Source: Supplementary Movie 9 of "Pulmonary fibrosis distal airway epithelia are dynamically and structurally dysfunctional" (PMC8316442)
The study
The authors grow primary human epithelial cells from small (distal, under 2 mm) airways of people with and without IPF at an air-liquid interface (ALI) on porous Transwell membranes. They film the cell layers and test how ERBB/EGFR and YAP signalling relate to collective cell movement and cell shape. They call a layer whose cells migrate collectively 'unjammed' and a non-migrating one 'jammed'.

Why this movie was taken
It is the YAP-inhibitor condition in a set that also has untreated and EGFR-inhibited IPF layers. IPF distal cells at ALI day 14 were given verteporfin (YAP inhibitor, 1 µM); by the methods, treatment lasted 2-4 h, then cells were washed and imaged in fresh starvation medium without the drug. Single panel, phase contrast, 20x, no fluorescent marker; grey levels are optical contrast only. One image every 20 min for 48 h (days 14-16); red clock in hours:minutes, 00:20 to 48:00. Scale bar 100 µm.

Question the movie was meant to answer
How much do the cells in the treated layer move over 48 h, and does this or the layer's appearance change with time?

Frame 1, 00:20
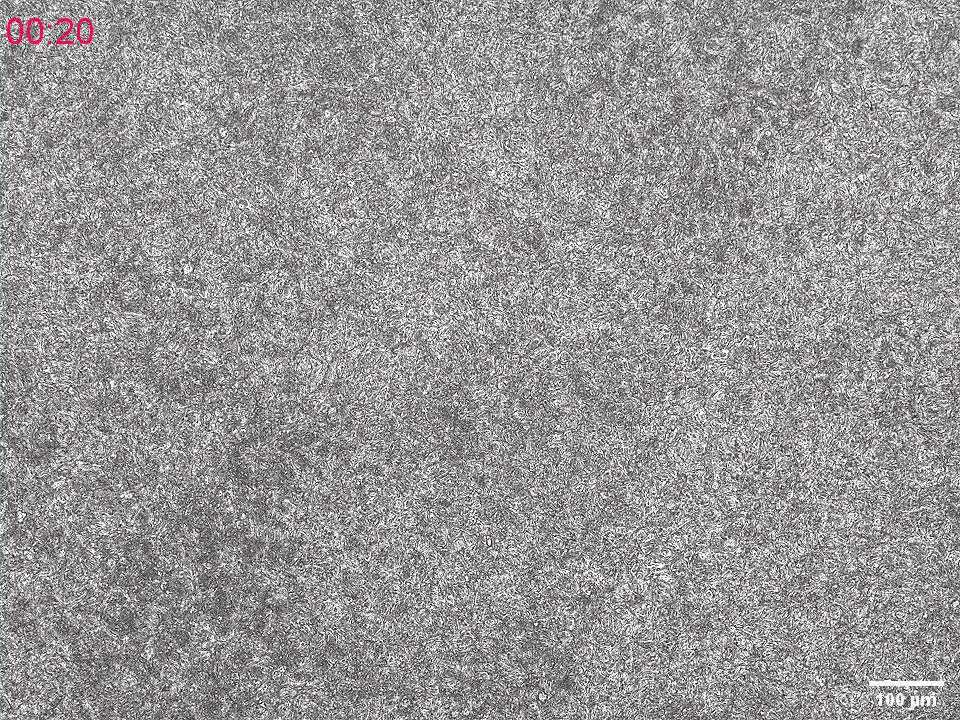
Epithelial cells from the distal airways of a lung with IPF form a packed sheet on a porous membrane, fed from below and exposed to air above. In such cultures basal progenitors anchor to the membrane and, over weeks, give rise to secretory and ciliated cells, while junctions couple neighbours mechanically. A maturing airway layer normally jams: each cell is caged by its neighbours and stops migrating. Day 14 is partway through that maturation.

YAP, a transcriptional co-activator, enters the nucleus when cells are stretched, spread or poorly confined, and with TEAD factors drives genes for growth, adhesion and cytoskeletal remodelling, including ERBB ligands such as amphiregulin. Verteporfin disrupts YAP–TEAD binding, though it also has YAP-independent effects. The test is whether a brief exposure, since washed out, leaves these cells migrating or caged.

At 00:20 the layer is confluent: fine, refractile texture runs unbroken across more than a millimetre, with no gaps or wound edge, so any migration would have to occur within the sheet. Scattered small, bright round bodies are probably rounded or shed cells, and the broad darker patches probably reflect local differences in thickness. Individual borders are hard to trace, and one frame cannot show whether the cells are moving.

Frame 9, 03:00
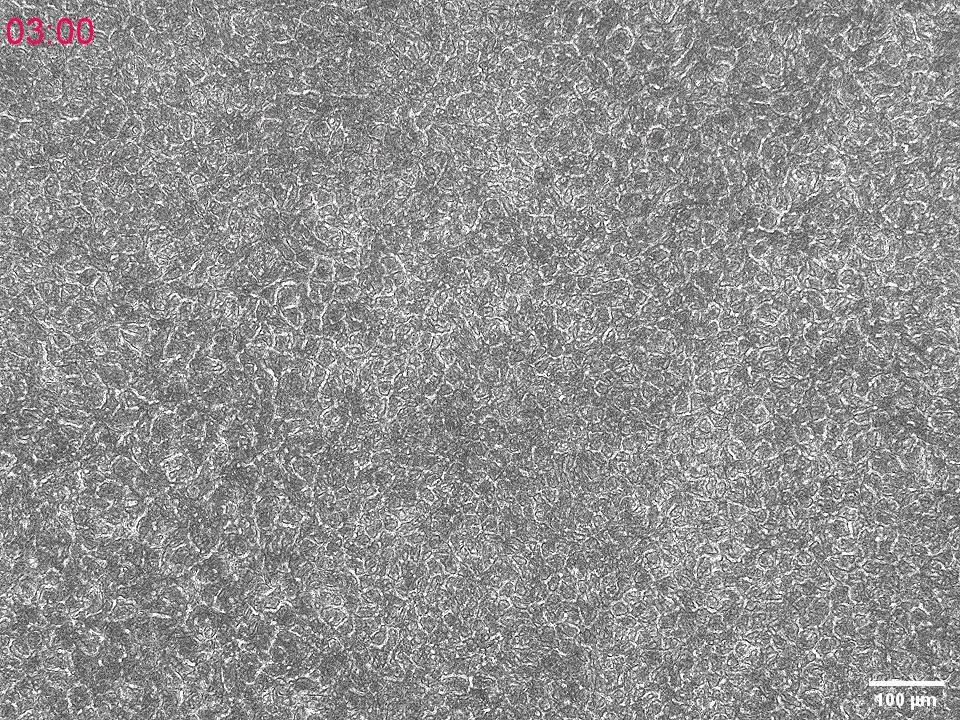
The epithelial cells are becoming outlined in place: between about 01:20 and 03:00 the fine texture gives way to short, bright, curved segments, some closing into partial rings. These are probably cell borders or the edges of small cell groups, since some rings span roughly 25-40 µm, large for a single packed airway cell. The change is strongest in the darker patches but spreads across the layer within two hours, and the sheet stays confluent.

The cells show no sign of migrating past one another. The whole field slides together by about 9 µm between 01:40 and 03:00, a rigid shift that fits settling of the stage or membrane, not cell crawling. Within that shift, neighbouring regions change their spacing by less than about 1 µm, and no swirl appears. That fits caged cells, though three hours is short.

What sharpens the borders is uncertain. Cells may be doming or contracting, or fluid-filled clefts may be opening between them. The untreated IPF and non-IPF layers also sharpen somewhat over their first two hours, so the shared wash, medium change, warming or focus settling could contribute, and the drug need not be the cause. Phase contrast cannot report YAP activity.

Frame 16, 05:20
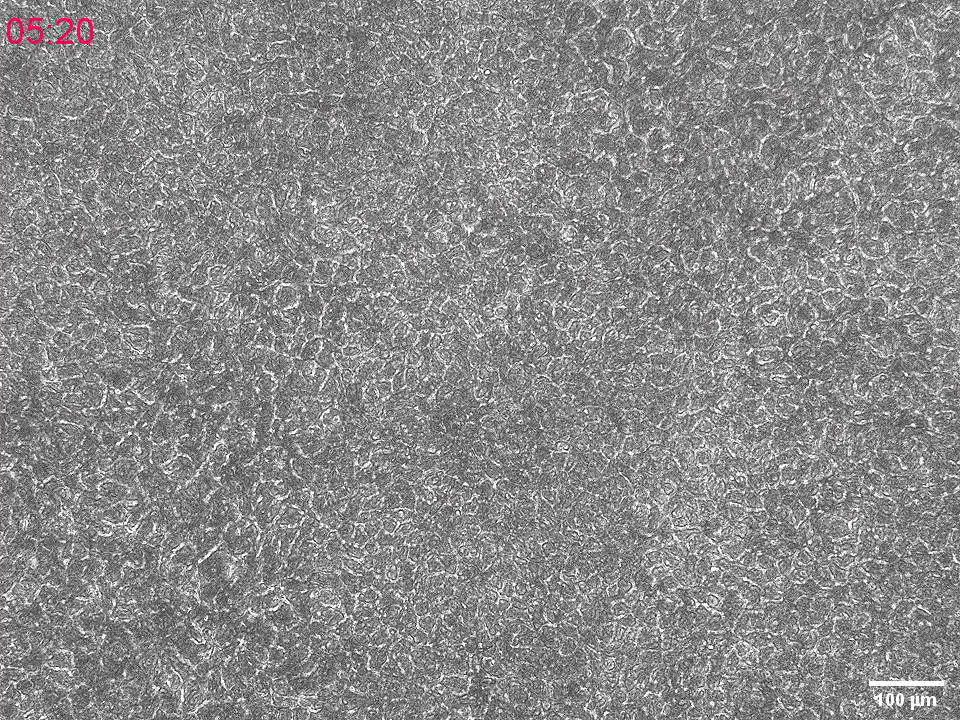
The epithelial cells largely hold their places and neighbours while their outlines change locally, as expected of a caged, jammed layer. Several ring-shaped outlines and curved segments seen at 03:00 are still within about 5 µm of the same positions at 05:20, a net movement of roughly 2 µm per hour or less. They show no common direction or swirl, so there is no sign of collective migration yet. One caution is that the outlines may mark cell groups or surface relief, so small movements of individual cells between them could be missed.

The outlining that developed rapidly before 03:00 has slowed. Some arcs shorten, break up or join differently, especially toward the right of the layer, while others persist. Cells are probably adjusting tension and apical shape at their junctions without trading places, though slight focus changes could also alter these edges. The sheet remains confluent, with no widespread rounding or detachment to suggest gross toxicity.

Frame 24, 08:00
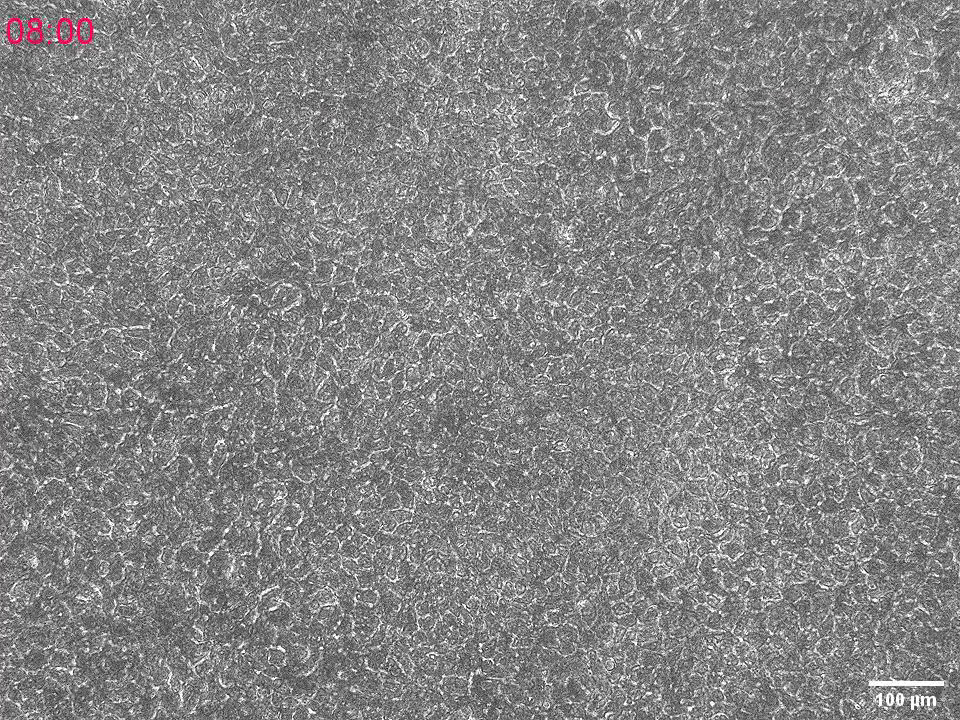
The epithelial cells still keep their places, and the outlining that appeared in the first hours has reached a plateau. A ring about 30-35 µm across left of the layer's centre stays within roughly 5 µm of its 05:20 position, though it becomes flatter and less complete. Neighbouring regions shift by only about 0.6 µm relative to the sheet, with no swirl, so the layer continues to look jammed.

Many outlines look weaker than at 05:20, but the whole field is dimming. Relative to the local brightness, outlines cover about as much of the layer as before, so there is no good evidence that the cells are flattening. Individual borders do change: some arcs break up, while a paired outline in the upper right sharpens by about 06:40 and then holds its place. Local remodelling therefore continues without visible neighbour exchange.

New surface activity begins at a few sites. A granular patch a few cells wide gains contrast in the upper middle from about 05:40, and a broader one does so in the upper right corner from about 06:20. Both stay put to 08:00. Doming, cells starting to leave the sheet, or mucus release could each produce them; phase contrast cannot choose.

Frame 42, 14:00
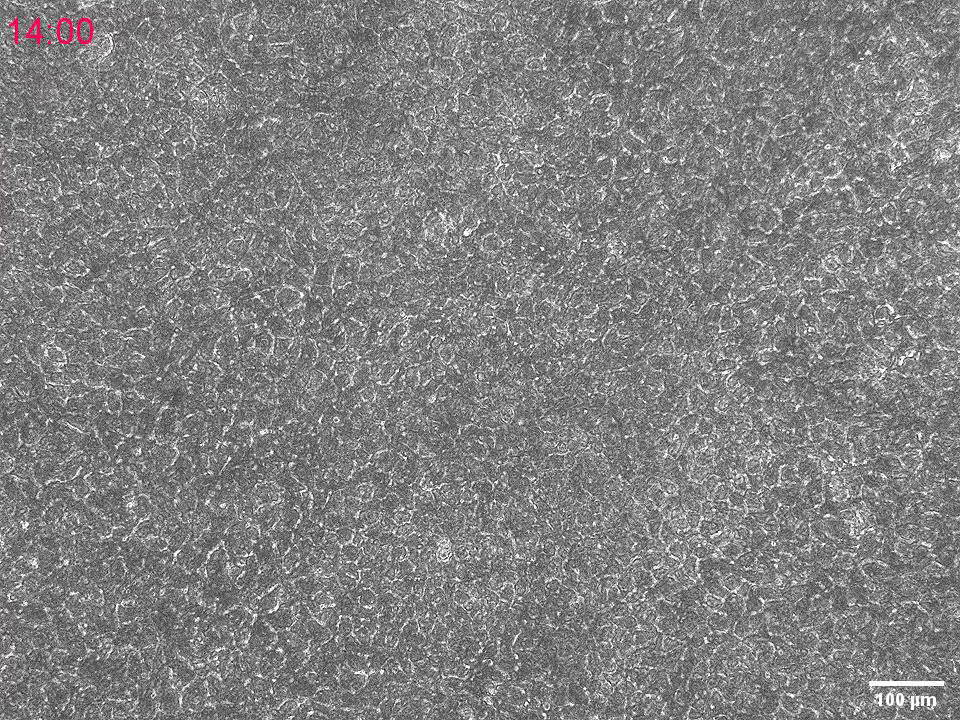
The epithelial cells stay caged through 14:00. The ring left of the layer's centre is still recognisable within about 5 µm of its 08:00 position, and the long arc and kinked outline in the upper right also keep their places. Cell-sized regions end the six hours a median of less than 2 µm from where they began, with no swirl. Outlines fade little once the continuing slow dimming of the field is allowed for.

The activity is local: granular, bright patches about 30-50 µm across, a few cells wide, appear at scattered sites. One in the upper middle is clear by 10:00 and has largely faded by 14:00; the older patch beside it, present since before 08:00, fades in the same period. Others arise near the right edge by about 09:00-10:00 and below centre by about 13:20. Another site below and right of centre changes form: by about 12:40-13:20 its granules give way to bright lines converging on one point.

Converging borders are what a sheet shows when cells meet over the site of an extruded neighbour, so extrusion is a good candidate here, alongside doming or mucus release. No gap opens where patches fade, so the sheet stays sealed, and surrounding cells are not set moving.

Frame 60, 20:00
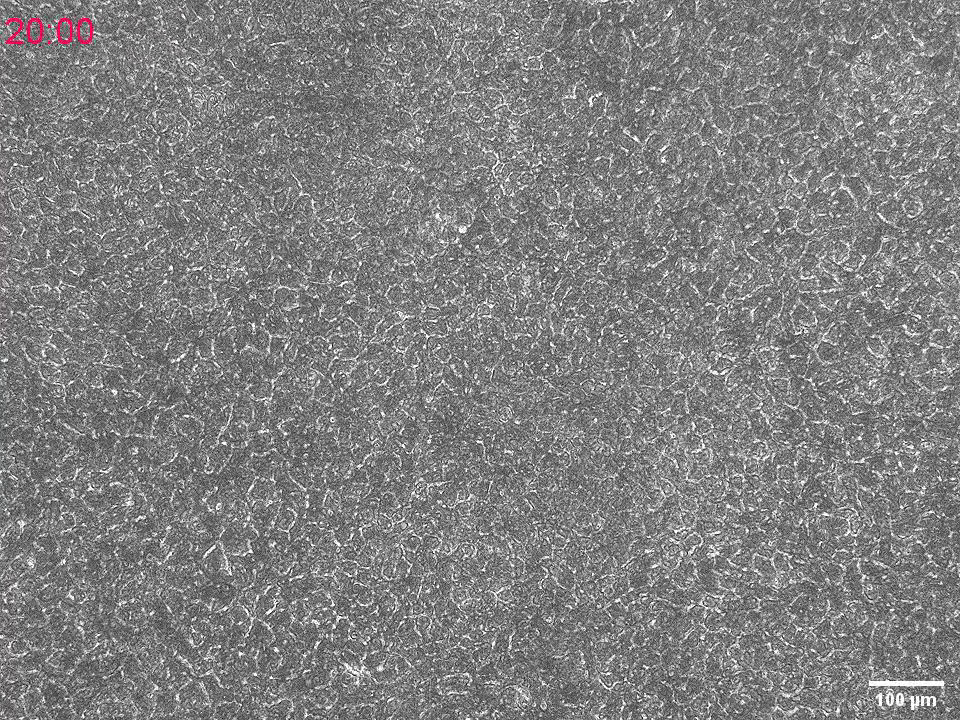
The epithelial layer still shows no collective migration at 20:00, although individual outlines keep being redrawn. The bright body in the upper middle and the kinked outline just above it stay within about 5 µm of their 14:00 positions. In the upper right the thick outlines seen at 14:00 break up, and by about 18:00-19:00 a small ring and a long neighbouring arc have formed there and then hold their places. Even so, most of the surface pattern is still recognisable in place after six hours, which argues against widespread neighbour exchange; single exchanges could be missed.

The cells are probably adjusting apical height and junctional tension within their cages. A slight, brief sharpening around 16:00 may be focus.

Several granular patches follow a sequence. The one below centre is compact from about 14:00 to 16:00, then thins to a few bright lines meeting at a point by about 18:00 and is gone by 20:00. One at the right edge takes a similar radial form before fading. Near the lower edge, a starburst of lines grows from about 14:20 and is still strong at 20:00. This could be extrusion with neighbours meeting over the site, but surrounding borders show no measurable inward movement, so gathered mucus remains possible. No gap opens.

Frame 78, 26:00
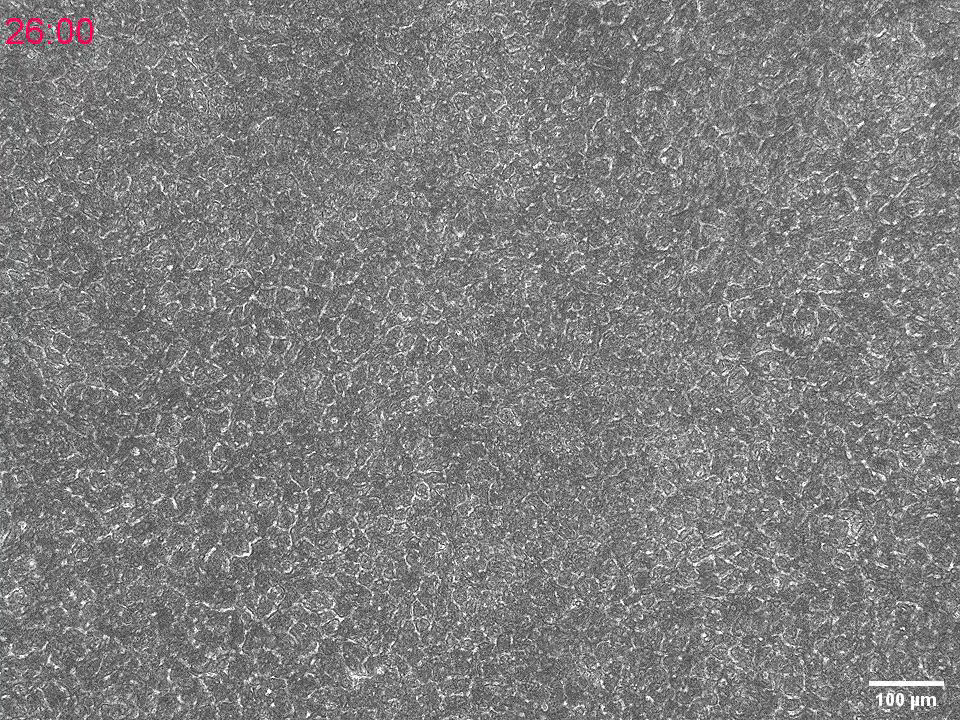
The epithelial cells remain caged through 26:00, and from about 23:00 the layer's surface outlines begin to soften. This is the first clear loss of outlining beyond the slow dimming of the field: after holding roughly steady until about 22:00, bright borders cover visibly less of the sheet by 26:00, and many look more broken. Cells are probably lowering their domed apices or easing junctional tension, though focus could contribute to such widespread softening.

A granular patch a few cells wide in the lower right stays within about 5 µm of its 20:00 position, under 1 µm per hour, and gains contrast. The starburst near the lower edge also holds its place, only slightly dimmer, and a curved outline in the lower left is still where it was. Cell-sized regions shift by a median of about 1.5 µm over the six hours, and no swirl forms. Some outlines do change beyond recognition, among them the kinked outline in the upper middle and the small ring in the upper right.

The granular cluster in the upper middle has largely dispersed by 22:00, leaving no gap. That fits cleared secretion or a completed extrusion; phase contrast cannot tell which. Nearly a day after washout, the sheet shows no sign of unjamming.

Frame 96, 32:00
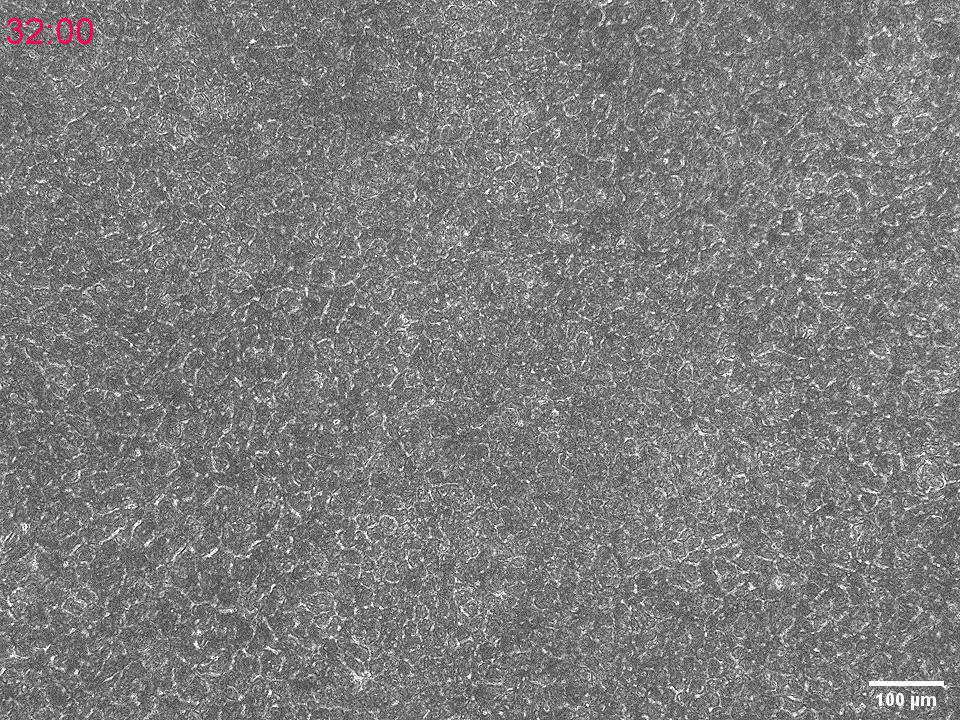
The epithelial cells still show no collective migration at 32:00, while small groups of them keep changing surface form in place. The starburst near the lower edge stays within about 5 µm of its 26:00 position at almost unchanged strength, and the granular patch in the lower right persists, somewhat fainter by 32:00. Below centre, a new patch becomes distinct at about 27:20 and by about 31:00 has thinned to a few lines meeting at one point, the sequence seen earlier elsewhere. At the right edge, a rounded, rimmed structure roughly 40 µm across sharpens from about 28:00-30:00 and persists.

The briefest event is in the upper right: a double-rimmed oval about 30-40 µm long appears between 29:40 and 30:00, is still there at 30:20 and is gone by 30:40. The outlines around it are undisturbed, and no gap or pair of daughter cells is left. A shed cell or mucus flake resting briefly on the surface fits better than a division within the sheet.

These staggered lifetimes point to local episodes of doming, extrusion or mucus release, not a layer-wide response. Outlining changes little after the softening that ended at about 26:00. The fixed landmarks and small displacements argue against unjamming more than a day after washout.

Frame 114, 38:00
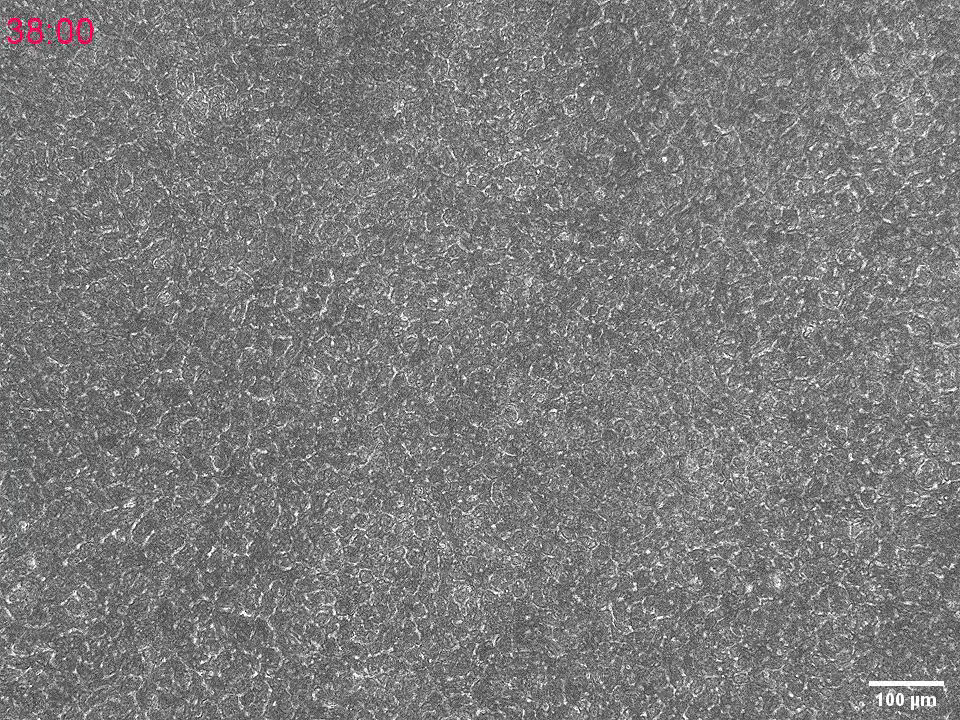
The epithelial cells remain caged through 38:00. A small granular cluster just right of centre, a bright round body in the upper right and a compact patch in the lower right all stay within about 5 µm of their 32:00 positions, under 1 µm per hour. Cell-sized regions across the layer move by a median of about 1.4 µm in six hours, with no swirl.

Local episodes continue out of step. The starburst near the lower edge dims by 38:00 but its converging lines are still recognisable, about 24 hours after it formed. The rimmed structure at the right edge keeps its place and size; its rim becomes patchy around 35:00-37:00 while its interior stays finely textured. In the upper left a new rounded patch with a partial rim, about 30 µm across, becomes distinct between about 34:00 and 36:00, at a site that was also granular from 13:00 to 19:00. Repeated activity at one place suggests a local feature of the layer, such as a secretory group or a persistent mound.

Outlines are a little fainter and more broken than at 32:00, including those in the lower left, probably from slight further apical flattening, though focus may contribute. Widespread neighbour exchange would have disrupted this preserved pattern; isolated exchanges could be missed.

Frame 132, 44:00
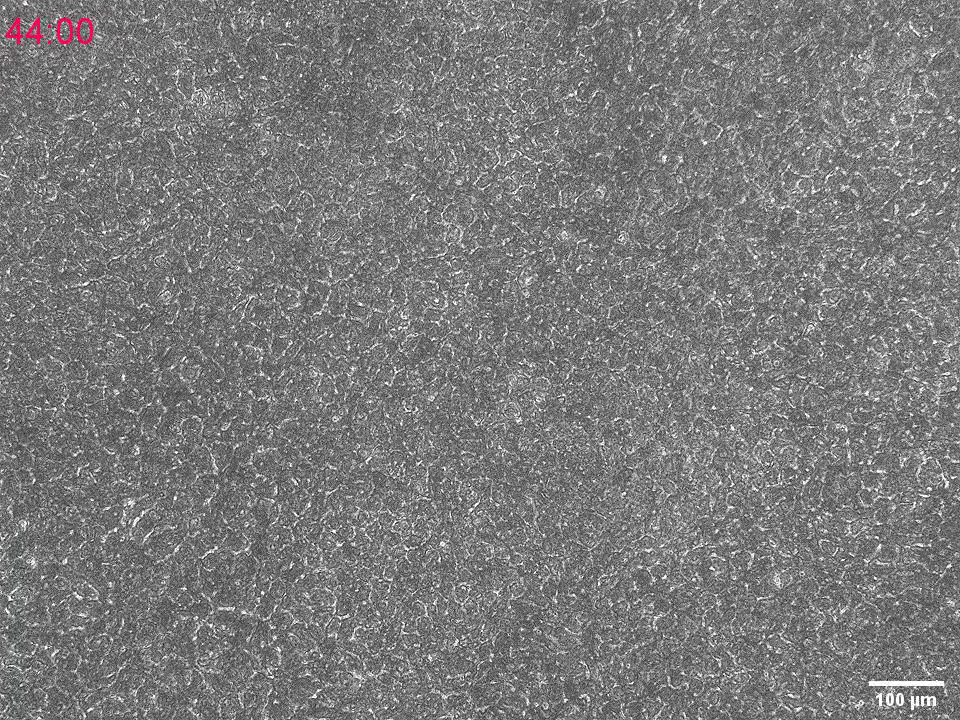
The epithelial cells remain caged through 44:00, nearly two days after washout. The granular cluster just right of centre and the compact patch in the lower right stay within about 5 µm of their 38:00 positions, still under 1 µm per hour, with no swirl.

At the right edge, the long-lived ring about 40 µm across regains a bright, curved rim by 39:00, then opens and redraws in place but is still there at 44:00. Its size and persistence suggest a few cells doming together or a mucus-covered mound, not one cell on the move. In the upper left, the rounded patch peaks in contrast around 40:00 and keeps a partial rim. In the lower left, a granular patch that had been compact begins to extend a curved border from about 43:00, so a new loop is starting to form beside it. The starburst near the lower edge is fainter, but its lines still meet at the same place.

The small bright body beside the compact patch shrinks abruptly between about 42:00 and 43:20 and is no longer distinct at 44:00, perhaps a shed cell or debris cleared from the surface; no gap opens. Elsewhere outlines weaken only slightly, so the softening is now slow. The preserved pattern argues against widespread neighbour exchange, though isolated exchanges could be missed.

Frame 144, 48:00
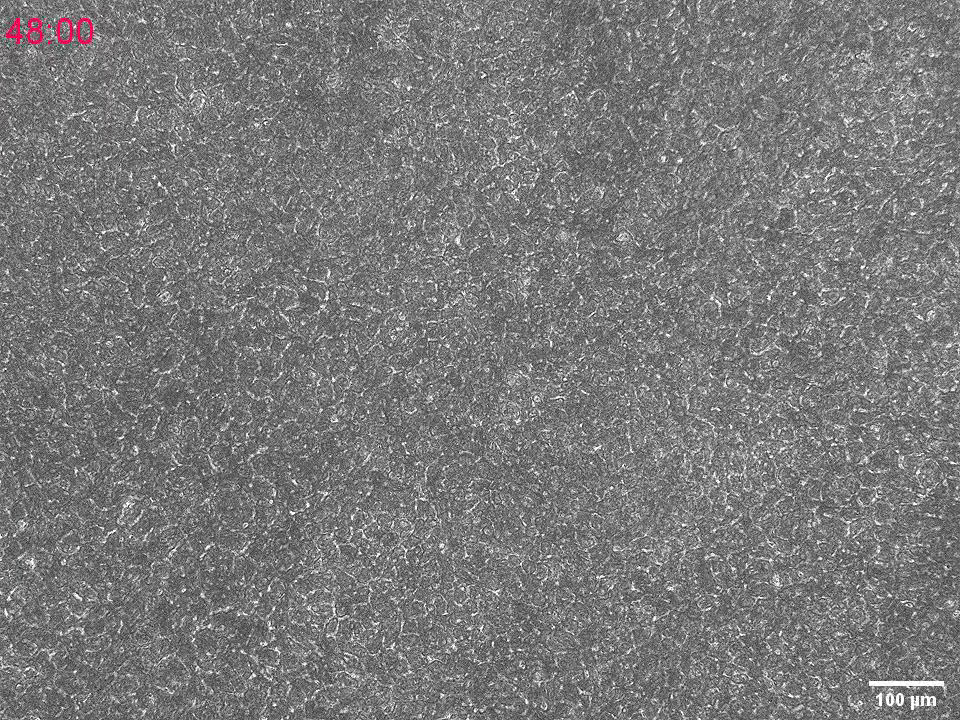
The epithelial cells end the 48 hours still caged. The compact patch in the lower right, the upper-left patch and a pair of small bright bodies in the upper right all stay within about 5 µm of their 44:00 positions, with no swirl. Over the last six hours cell-sized regions move by a median of only about 1.2 µm.

Surface form keeps changing locally. In the lower left, a granular patch that was compact earlier becomes part of an elongated loop about 40 µm long by 46:00-47:00. The ring at the right edge opens and partly re-forms in place until about 47:20, then loses most of its rim by 48:00 and leaves a textured patch, with no gap. A small domed group relaxing its apices, or thinning mucus, would fit, though focus could contribute.

Overall, the layer's outlining came and later softened without migration, so changes in surface relief did not amount to unjamming. The untreated IPF layer filmed over the same days streams by roughly 15-25 µm every 20 minutes, so stillness is not simply what these cultures do. Brief YAP inhibition is the likely reason, but verteporfin also has YAP-independent effects (PMC5438678), and one field per condition cannot exclude differences between wells.

